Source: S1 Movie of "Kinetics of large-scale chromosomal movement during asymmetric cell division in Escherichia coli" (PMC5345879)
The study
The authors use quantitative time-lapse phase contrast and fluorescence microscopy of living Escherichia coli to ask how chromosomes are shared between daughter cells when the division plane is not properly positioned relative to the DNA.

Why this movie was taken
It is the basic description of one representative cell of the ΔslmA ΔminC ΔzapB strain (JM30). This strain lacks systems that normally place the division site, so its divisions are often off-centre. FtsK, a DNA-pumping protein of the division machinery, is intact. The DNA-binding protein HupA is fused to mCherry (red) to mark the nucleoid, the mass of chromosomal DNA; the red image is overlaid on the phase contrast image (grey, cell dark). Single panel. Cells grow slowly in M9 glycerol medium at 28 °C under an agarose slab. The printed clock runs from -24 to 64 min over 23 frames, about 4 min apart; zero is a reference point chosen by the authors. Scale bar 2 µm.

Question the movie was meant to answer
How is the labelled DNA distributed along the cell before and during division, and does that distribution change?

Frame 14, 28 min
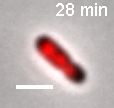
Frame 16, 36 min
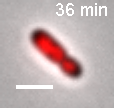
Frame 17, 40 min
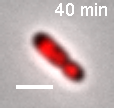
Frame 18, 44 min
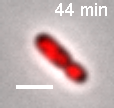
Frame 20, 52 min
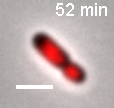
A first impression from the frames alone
DNA accumulates against a local density step: the small lobe becomes denser than the DNA that feeds it. Seen: from 24 to 36 min the small lobe extends and is dimmer than the main mass. From 36 to 44 min it mainly brightens, with little further extension. By 40-48 min it is clearly brighter than the septum-side end of the larger nucleoid just across the neck. Known: FtsK is an ATP-driven DNA translocase. Inference: passive spreading through an open neck should level density across it, so an inversion argues for active pumping into a confined space. A spread-then-pack sequence would also be a useful kinetic signature of pumping. A fold or compaction of the lobe is the main alternative, but the notes report a rising share of displayed signal (about 23% to 30%) over the same frames.

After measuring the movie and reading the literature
Small daughter's nucleoid outshines its neighbour across septum
In one dividing cell, the DNA-marker protein in the small daughter first spreads and then brightens above the level just across the closing septum; the paper already plots this and attributes such movement to DNA pumping, but the brightness step of this marker does not by itself prove pumping.

Two tests needed for the first reader's claim are missing or went against it. This cell carries no DNA dye and has no pump-dead partner. And in the two other cells that can be measured, the HupA brightness step is not specific to pumping.

What is seen is sound. In this one cell the red lobe extends toward the pole until 36 min, then holds its edge while brightening, and its share of the signal climbs from 0.21 to 0.30. In matched windows beside the neck, the lobe-to-neighbour ratio goes from 0.79 at 36 min to 1.08 at 40 min and 1.31 at 48 min. Clipping would hide the effect, not create it, and a blurred equal-density model stays at or below 0.99. The step is modest: window shifts move single frames across one, and half of the crossing is the donor end dimming.

The cause is less secure. HupA is a protein that FtsK probably strips from DNA, and its signal stops following DNA late in division. In the one other pump-active cell, HupA is already inverted (1.15-1.26) before import begins, then its share stays flat while the DNA dye ratio climbs to 1.6-2.3. In the one pump-dead cell, window averages stay below one for both labels, as pumping predicts. But its HupA peak rises above its neighbour (1.05-1.15) with no gain in share. That meets the reader's refutation test for peaks though not for averages. One published pump-dead trace even shows a rising DNA share.

Pumping is still the likeliest cause in this cell, at about 75%, because the step arrives with a real rise in share and because the authors' population data with a DNA dye point to FtsK. The inversion is not what proves it, and movement against a density gradient was not tested.

The observation is in print. Fig 1A of PMC5345879 plots this cell with the lobe below its neighbour at 28 min and above the septum-side shoulder at 40 min, and Fig 1C plots the share rise. What remains is a local ratio and an order of events from one cell. A fair test would measure the DNA dye ratio in the raw images of many pump-active and pump-dead cells, matched for septum position.

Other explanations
1. Compaction or refolding without transfer; about 10% as main cause. For: the S5 lobe peak rises 192->253 (frames 19-22) with share 0.094-0.107. Against: S1 share rises about 9 points in 12 min.
2. Donor-end thinning or retreat; a real contributor, about 7% as main cause. For: donor window falls 138->117; S3 HupA ratio moves between 0.96 and 1.30 while share is nearly steady. Against: the S1 lobe itself brightens and gains share.
3. HupA redistribution without matching DNA; about 5%. For: HupA and DAPI diverge in S3 and in traces. Against: they agree early in translocation (text). Not separable in S1 without DAPI.
4. Clipping, gain, blur or lobe geometry; about 3%. Clipping lowers the lobe; the ratio is within-frame; the published profile agrees; null 0.83-0.99. Against dismissing it: window placement alone moves single frames across 1.

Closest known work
PMC5345879 (source, opened): same cell, profile plotted, FtsK named as cause from population data; differs only in not stating the local lobe-versus-neighbour comparison.
PMC6593407 (opened, passages): SpoIIIE moves DNA into the small B. subtilis forespore, which swells with DNA, and strips bound protein; different organism, no density step across the septum in the passages read.
PMC4396457 (opened, passages): review; FtsK translocation releases most DNA-binding proteins; no density step.
PMC4423119 and PMC3646729: search results only.
Left as new: a local ratio and an extension-then-brightening order measured in one cell, descriptive refinements of a published figure.

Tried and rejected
Minimum-width septum finding failed in early main frames and a fixed window missed the S3 septum; replaced by the red dip. A straight-axis S3/S5 run had a jittering septum and was repeated along a curved path with a constrained septum and +/-2 px shifts. In a check, late S3 HupA ranges straddle 1 (for example 0.81-1.37) while DAPI ranges stay above 1.3. S3 DAPI was about 1.3 in one pre-import frame (frame 3), so a small DAPI inversion also exists before pumping. S5 DAPI is noisy, and clipped in up to 0.63 of pixels in early frames; only frames 11-24 are used. Lobe versus main peak rejected because of clipping. Searches found no septum-flanking density step; that does not prove absence.

